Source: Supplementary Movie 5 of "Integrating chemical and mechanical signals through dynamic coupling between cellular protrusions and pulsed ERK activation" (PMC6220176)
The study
The authors film living cultured cancer cells carrying fluorescent reporters of Ras, PI3K, ERK, actin and adhesion, and study how ERK activity over time relates to activity at the cell edge and to the substrate.

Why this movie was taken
Most other movies in the study show only the basal surface or a single plane; lattice light-sheet microscopy gives a 3D view over time, including contact with the substrate. Human breast cancer MCF7 cells express ERKKTR-RFP (red), an ERK activity reporter that shuttles between nucleus and cytoplasm and leaves the nucleus when ERK is active, and paxillin-GFP (green), a focal adhesion component. No drug or growth factor addition is stated. The large view and three small views on the right are four perspectives of the same cell; the legend mentions one cell, although a second, brighter red one is in view. One volume every 60 s; the clock (h:min:s) runs from 00:00:00 to 01:57:00. Scale bar 8 µm (large view).

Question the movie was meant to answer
How do cell shape, paxillin and the location of the ERK reporter change over time, and are these changes related?

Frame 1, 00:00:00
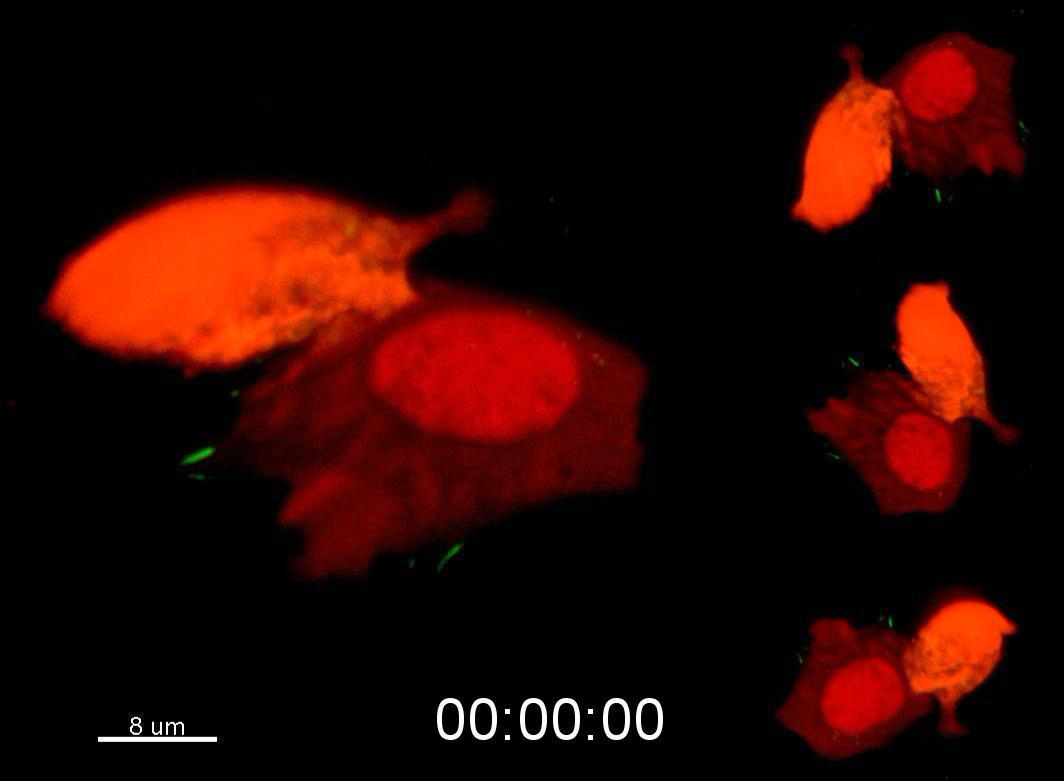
The flatter MCF7 cell starts with low ERK activity: its ERKKTR is concentrated in a smooth oval nucleus and is much weaker in the surrounding cytoplasm. Active ERK phosphorylates this reporter, which favours its nuclear export; when ERK falls, phosphatases reverse this and the reporter returns within minutes, so its location reports the recent balance of kinase and phosphatase. ERK sits downstream of Ras, Raf and MEK, which growth factor receptors and integrin adhesions can both feed. Paxillin is a scaffold at those adhesions, where integrins link matrix to actin. With no stimulus stated, the movie asks whether spontaneous changes in spreading and adhesion accompany changes in ERK.

This cell is already spread and angular, with concave edges between corners, as expected of a cell under tension between anchored points. Paxillin marks only a few elongated adhesions, a few micrometres long at most, just outside the visible reporter edge on two sides. They probably lie beneath lamella too thin to hold much detectable reporter, although retraction fibres are possible. Their streak shape suggests mature, load-bearing contacts.

The neighbour is plumper, with a knobbed process. Its reporter is so abundant that no nuclear boundary can be made out, so its ERK state cannot be judged.

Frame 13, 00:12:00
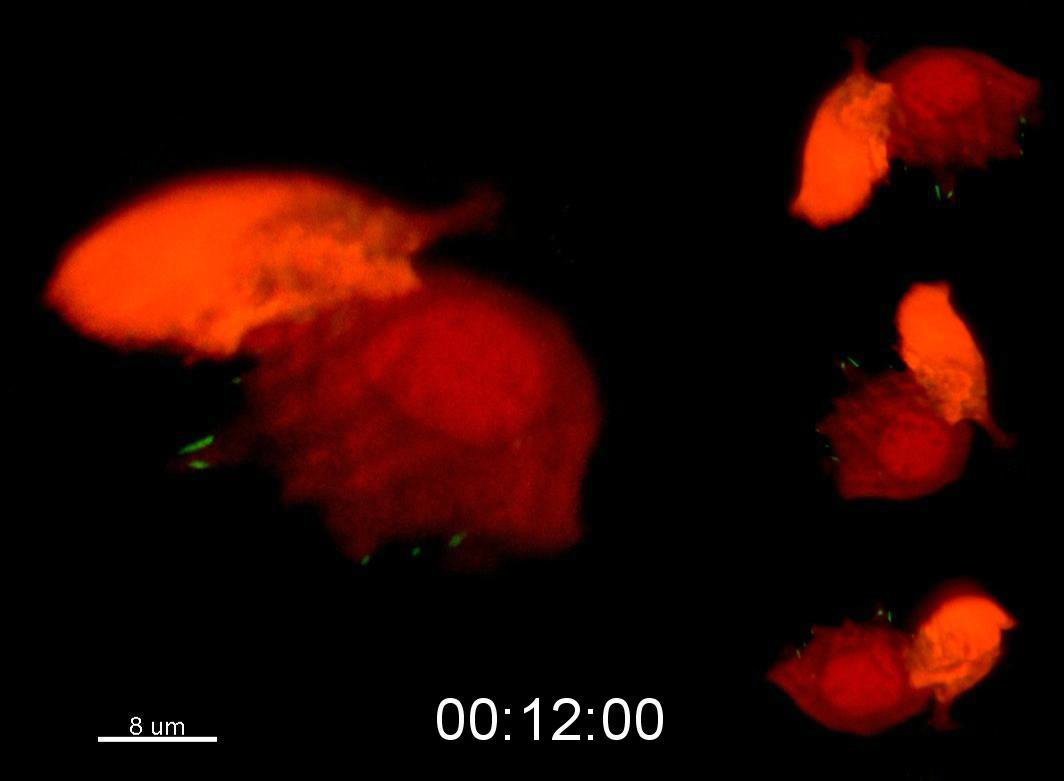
ERK activity is probably rising in the flatter cell: its reporter drains steadily from the nucleus while the cytoplasm brightens, so the nuclear signal falls from about 2.3 to 1.7 times the cytoplasmic signal by 12 min and the nucleus stands out less. Bleaching would not brighten the cytoplasm. Thickening of the cell body could add to cytoplasmic signal, but would not readily explain the nuclear loss.

The cell reshapes as this happens. The margin beyond the nucleus, away from the neighbour, withdraws about 3 µm and rounds up, mostly after 6 min, and the lower lobe pulls in. Meanwhile the concave edge between corners fills outward by several micrometres, so this is redistribution of the edge, probably local actin protrusion balanced by contraction elsewhere, rather than simple collapse.

Cytoplasm now reaches the paxillin adhesions on both sides, supporting the earlier idea of thin lamella over them. The long lower streak shortens, its small companion brightens until about 9 min and then fades, and another small contact appears nearby from about 10 min, suggesting adhesion turnover. Reporter export and reshaping overlap too closely to say which leads.

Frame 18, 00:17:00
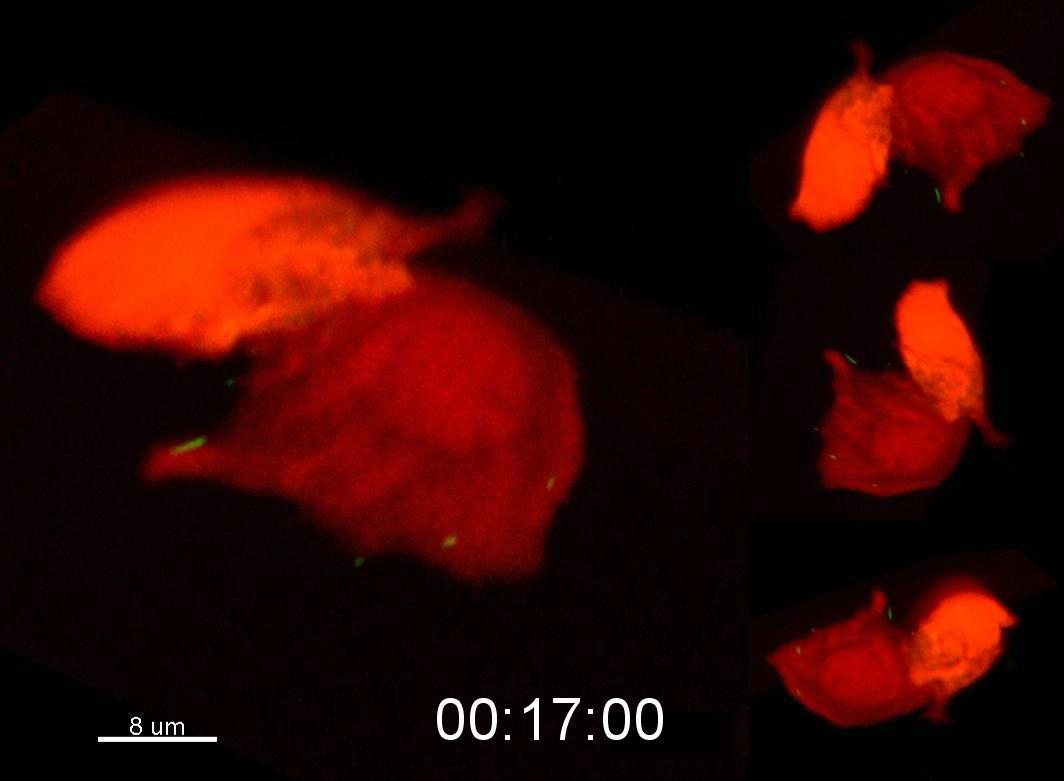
The flatter cell spreads along its free lower side and turns its left-hand anchor, below the neighbour, into a true protrusion. A reporter-filled lobe pushes out at the lower margin from about 12 min and is part of a 2–3 µm advance there, carrying cytoplasm over the lower paxillin contacts. The faint cytoplasm around the paired left-hand streaks also fills into a tapered process, whose tip passes the surviving streak. The edge between process and lower lobe smooths into a concave arc, as expected if tension spans two anchored points. The margin away from the neighbour retracts about 1 µm, so extension, probably driven by actin assembly, now outweighs withdrawal.

Adhesions turn over selectively: the smaller streak of the pair and the middle contact under the lower lobe fade within a few minutes, while the larger streak persists and a small contact becomes visible inside the retracting margin.

The nucleus still stands out, but only about 1.4 times as bright as the cytoplasm, consistent with ERK activity still rising. The background brightens too, which slightly flattens contrast, but the fall in ratio began before this haze.

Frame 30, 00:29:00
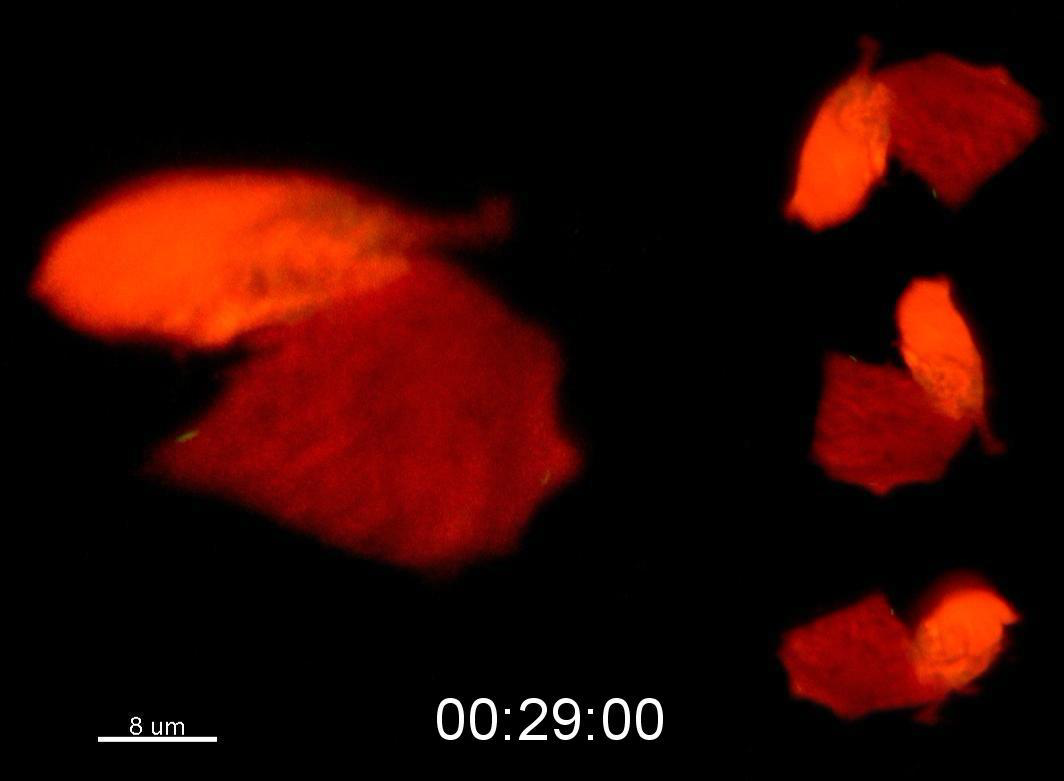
ERK activity continues to rise slowly in the flatter cell. The nuclear signal falls from about 1.4 times the cytoplasmic signal to parity, reached at about 27 min, leaving ERKKTR nearly even between nucleus and cytoplasm. The background haze at 17 min clears by 19 min while the fall continues, so haze did not cause it. The nucleus dims while the cytoplasm brightens slightly and the cell's mean signal hardly changes, which fits redistribution better than bleaching.

The cell meanwhile fills the gaps around its left-hand process, advancing 1–2 µm on both sides so that the process becomes a broad corner, probably through actin-driven spreading. The lower lobe retracts and its small paxillin contacts fade after 21 min and are gone by about 26 min, consistent with adhesion disassembly beneath a withdrawing edge, although bleaching may contribute. The larger left-hand streak shrinks but persists.

On the opposite margin, the edge pulls in on either side of a surviving contact, and between 27 and 29 min a small point extends about 1 µm there. Adhesion probably holds this site while contraction draws in its flanks.

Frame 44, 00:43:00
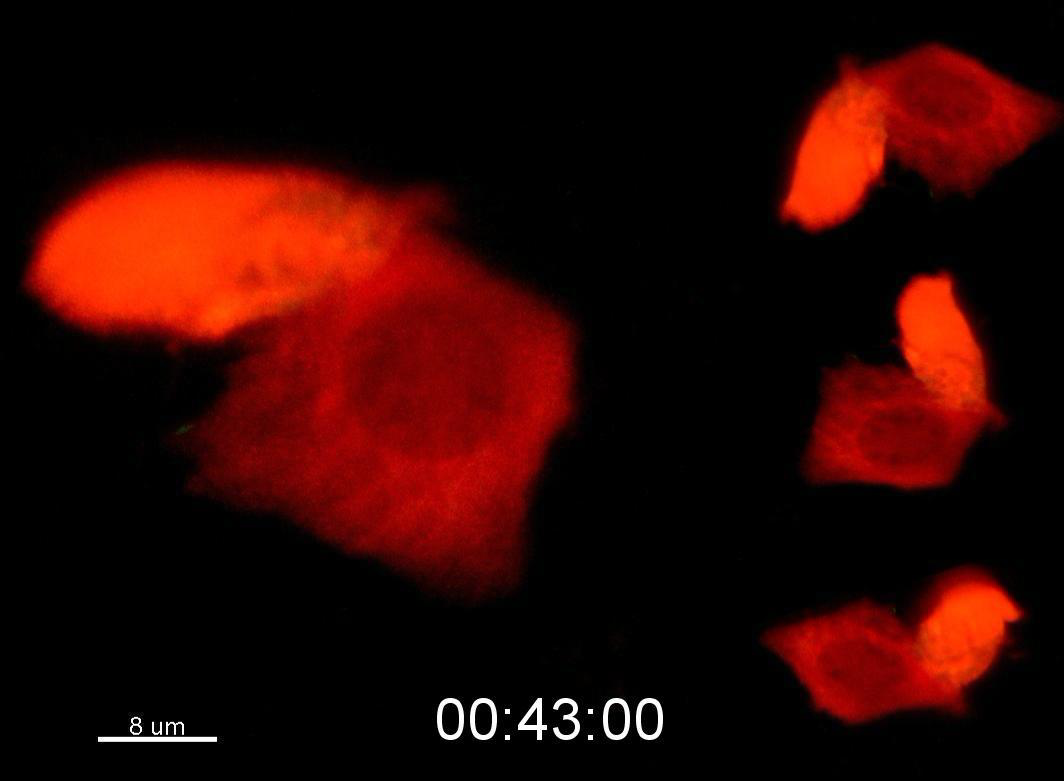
ERK activity rises further in the flatter cell: ERKKTR passes from nearly even to clearly depleted in the nucleus, which emerges as a faint dark oval at 34–36 min and sharpens through 43 min as the surrounding cytoplasm brightens. This reverses the starting pattern and strengthens the earlier reading of gradual net export. Cell thickening may add to the cytoplasmic brightness, but it does not readily explain the dark nucleus.

The edge reorganises at about the same time. Between 31 and 34 min the small point on the margin away from the neighbour is absorbed into a straighter edge, and its paxillin contact fades, so that anchor was short-lived. The lower lobe, previously retracting, now extends about 2 µm into a pointed corner, probably by local actin assembly. The left-hand corner withdraws 2–3 µm, mainly after 38 min, leaving its fading paxillin streak at or just beyond the visible edge, consistent with weakening anchorage.

The neighbour's process also shortens by several micrometres. Point loss and the clearer export nearly coincide, so cause remains open.

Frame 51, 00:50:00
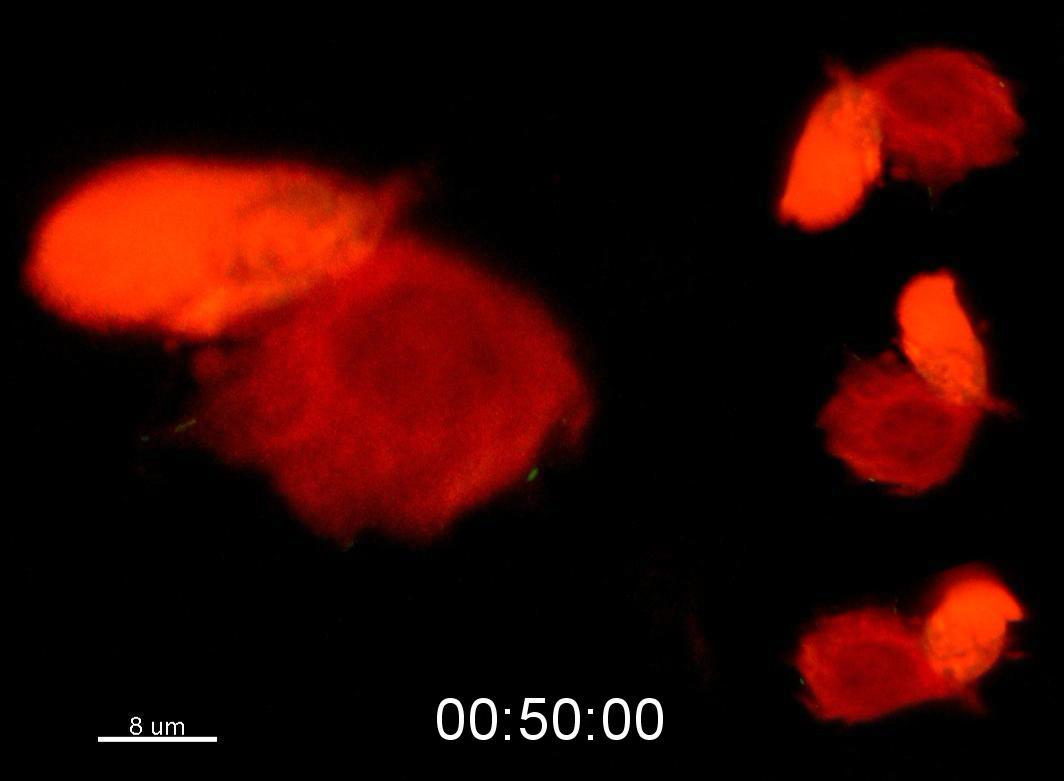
The flatter cell contracts and gives up its angular shape while ERKKTR stays depleted from the nucleus. Its free footprint shrinks by about a fifth, mostly after 45 min. The nuclear boundary softens slightly by 50 min; this could be a small fall in ERK activity, but rounding could equally place more cytoplasm above and below the nucleus.

The lower corner that had just extended loses its reporter-filled cytoplasm from about 45 min, becomes a faint remnant by 48 min and is gone by 50 min, a withdrawal of roughly 5 µm. Actomyosin probably pulls the thick cytoplasm back first, leaving a thin sheet that follows. The left-hand corner also rounds in, while the margin away from the neighbour pushes out a ragged point of 1–2 µm.

A new paxillin contact appears beside the vanishing corner at 48 min and strengthens by 50 min, probably an adhesion maturing under tension. The left-hand streak persists without clear strengthening as cytoplasm withdraws past it, and a second, fainter spot appears about 2–3 µm farther out on a thin strand, probably an adhesion left holding a retraction fibre. A high-ERK state thus coincides with both retraction and new adhesion, not uniform spreading.

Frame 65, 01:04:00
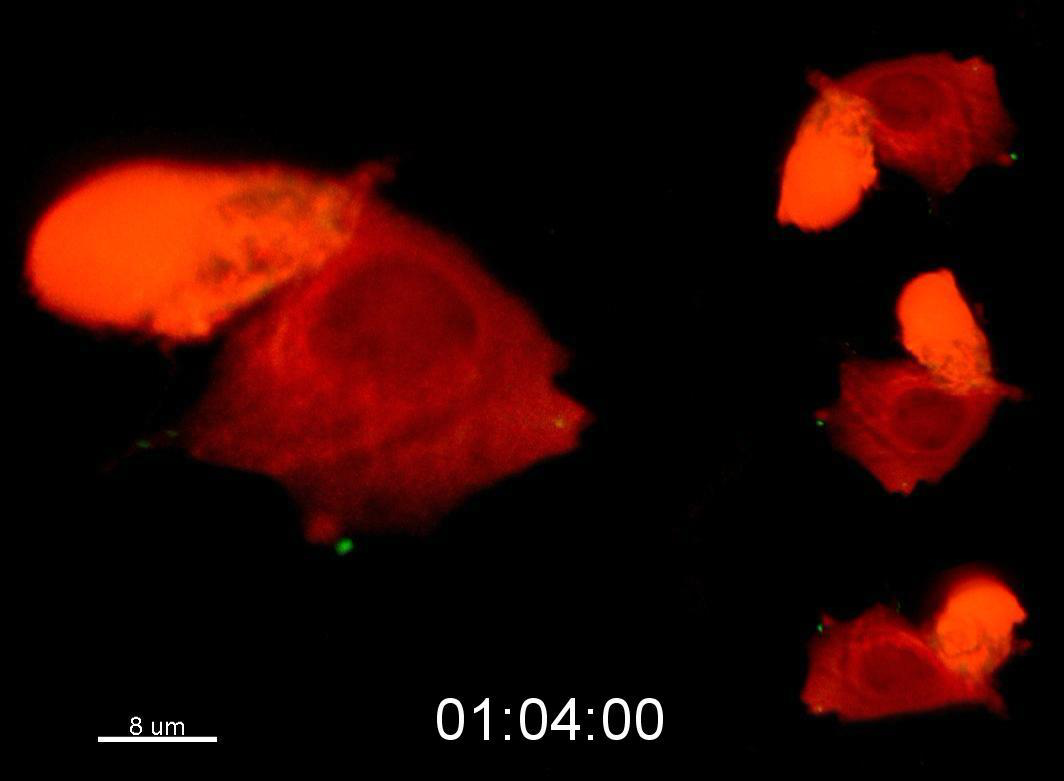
The flatter cell rebuilds an angular, anchored shape but goes on contracting while ERKKTR stays depleted from the nucleus. The nucleus becomes a crisp dark oval after 57 min, but the neighbour's internal detail sharpens at the same moment, so this is largely focus. The nuclear signal stays about 0.85–0.9 of the cytoplasmic signal, so ERK activity looks high but not rising; a slight fall from the 45 min level is possible.

From 52 to 55 min the margin puts out small lobes, probably actin-driven protrusions or blebs. By 62–64 min the edge has pulled into concave arcs between pointed corners, as expected under actomyosin tension. Anchorage shifts accordingly: the contact beside the lost corner persists to 57 min, then disappears, while another paxillin spot 3–4 µm away marks the new outer corner. A faint trace under the lower lobe strengthens in place from 53 min, suggesting paxillin recruitment to a fixed contact, and by 60 min cytoplasm has drawn back from it. Two spots also persist on the thin left-hand strand beyond the retreating edge.

The nucleus shifts about 3 µm toward the neighbour, perhaps pulled by the same rearrangement. The high-ERK state thus accompanies both rounding and re-anchoring.

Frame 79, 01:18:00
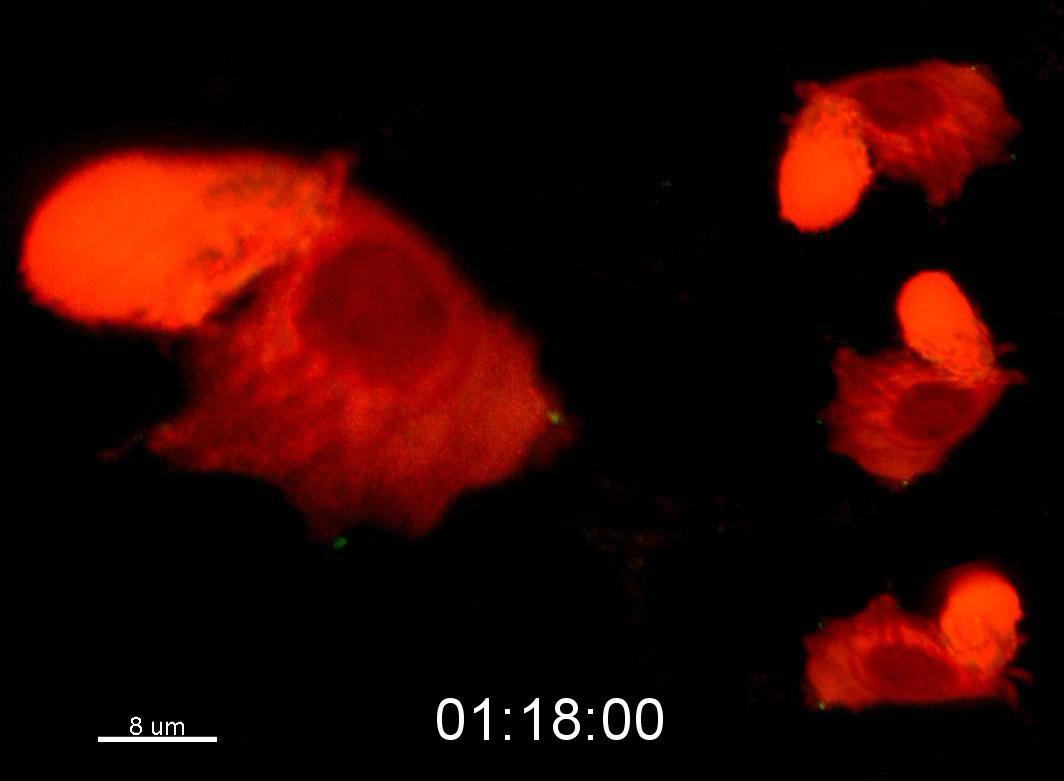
The flatter cell keeps ERK activity high and shifts its spreading toward the left-hand corner. ERKKTR stays depleted from the nucleus with nearly constant contrast until about 76 min; over the last two minutes contrast deepens as cytoplasm beside and below the nucleus brightens. Further export is possible, but paxillin-GFP is also becoming detectable as a diffuse cytoplasmic haze there, so local thickening could contribute.

Cytoplasm advances 3–4 µm along the faint left-hand strand and its two small paxillin spots by about 76 min, then slips back about 1 µm, so this earlier anchor site is reused as a path for re-extension. The corner away from the neighbour does the reverse: its tip withdraws until, by 70 min, the edge meets the paxillin contact that had lain just inside it. Retraction stalls there, and at 78 min a small lobe reappears beyond the contact. This fixed adhesion probably resists actomyosin pull and gives new protrusion a foothold.

Paxillin at the lower contact holds its place but dims, clearly by 78 min, suggesting partial disassembly or bleaching. A rounded knob beside it comes and goes before disappearing by 77 min, perhaps a bleb. Up to about 76 min these local edge cycles run without a matching change in ERK.

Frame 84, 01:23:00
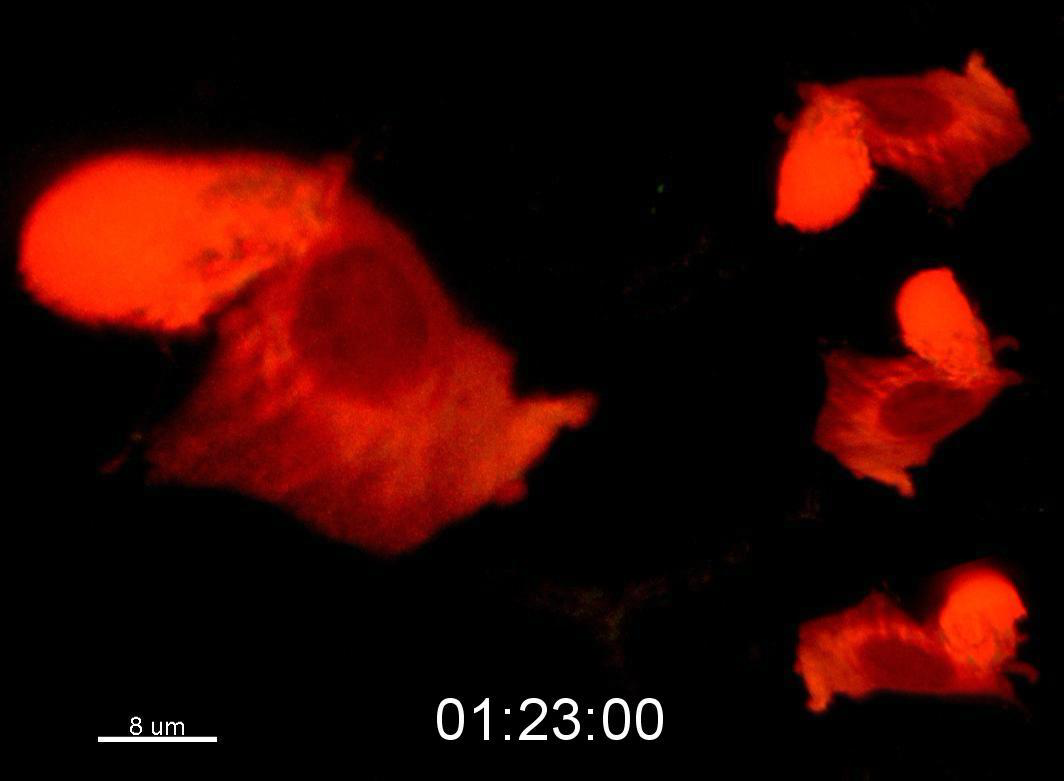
The flatter cell launches a fast protrusion at the corner away from its neighbour, and nuclear depletion of ERKKTR deepens at almost the same time. The small lobe beyond the paxillin contact fills by 79–80 min into a thick fold, probably an actin-driven ruffle, and by 83 min has narrowed to a finger reaching about 3 µm past the old contact. Between about 76 and 81 min the nuclear signal drops from roughly 0.8 to 0.7 of the cytoplasmic signal.

Diffuse paxillin-GFP also brightens sharply in the fold, the finger and the cytoplasm below the nucleus. ERK should not make diffuse paxillin brighter, so thicker cytoplasm probably explains part of the change. But reporter contrast also deepens beside the nucleus where paxillin hardly brightens, so a second, smaller rise in ERK is plausible. Reporter brightness in the finger itself cannot map local ERK activity.

The focal contact fades by about 80–81 min as the fold grows, through disassembly or masking by the bright fold; no discrete contact is resolved along the finger. The lower contact also disappears by 80 min, and the two points there merge into one blunt corner, consistent with lost anchorage. Meanwhile the margin beside the nucleus retracts about 2 µm and the nucleus narrows slightly, suggesting that contraction squeezes it.

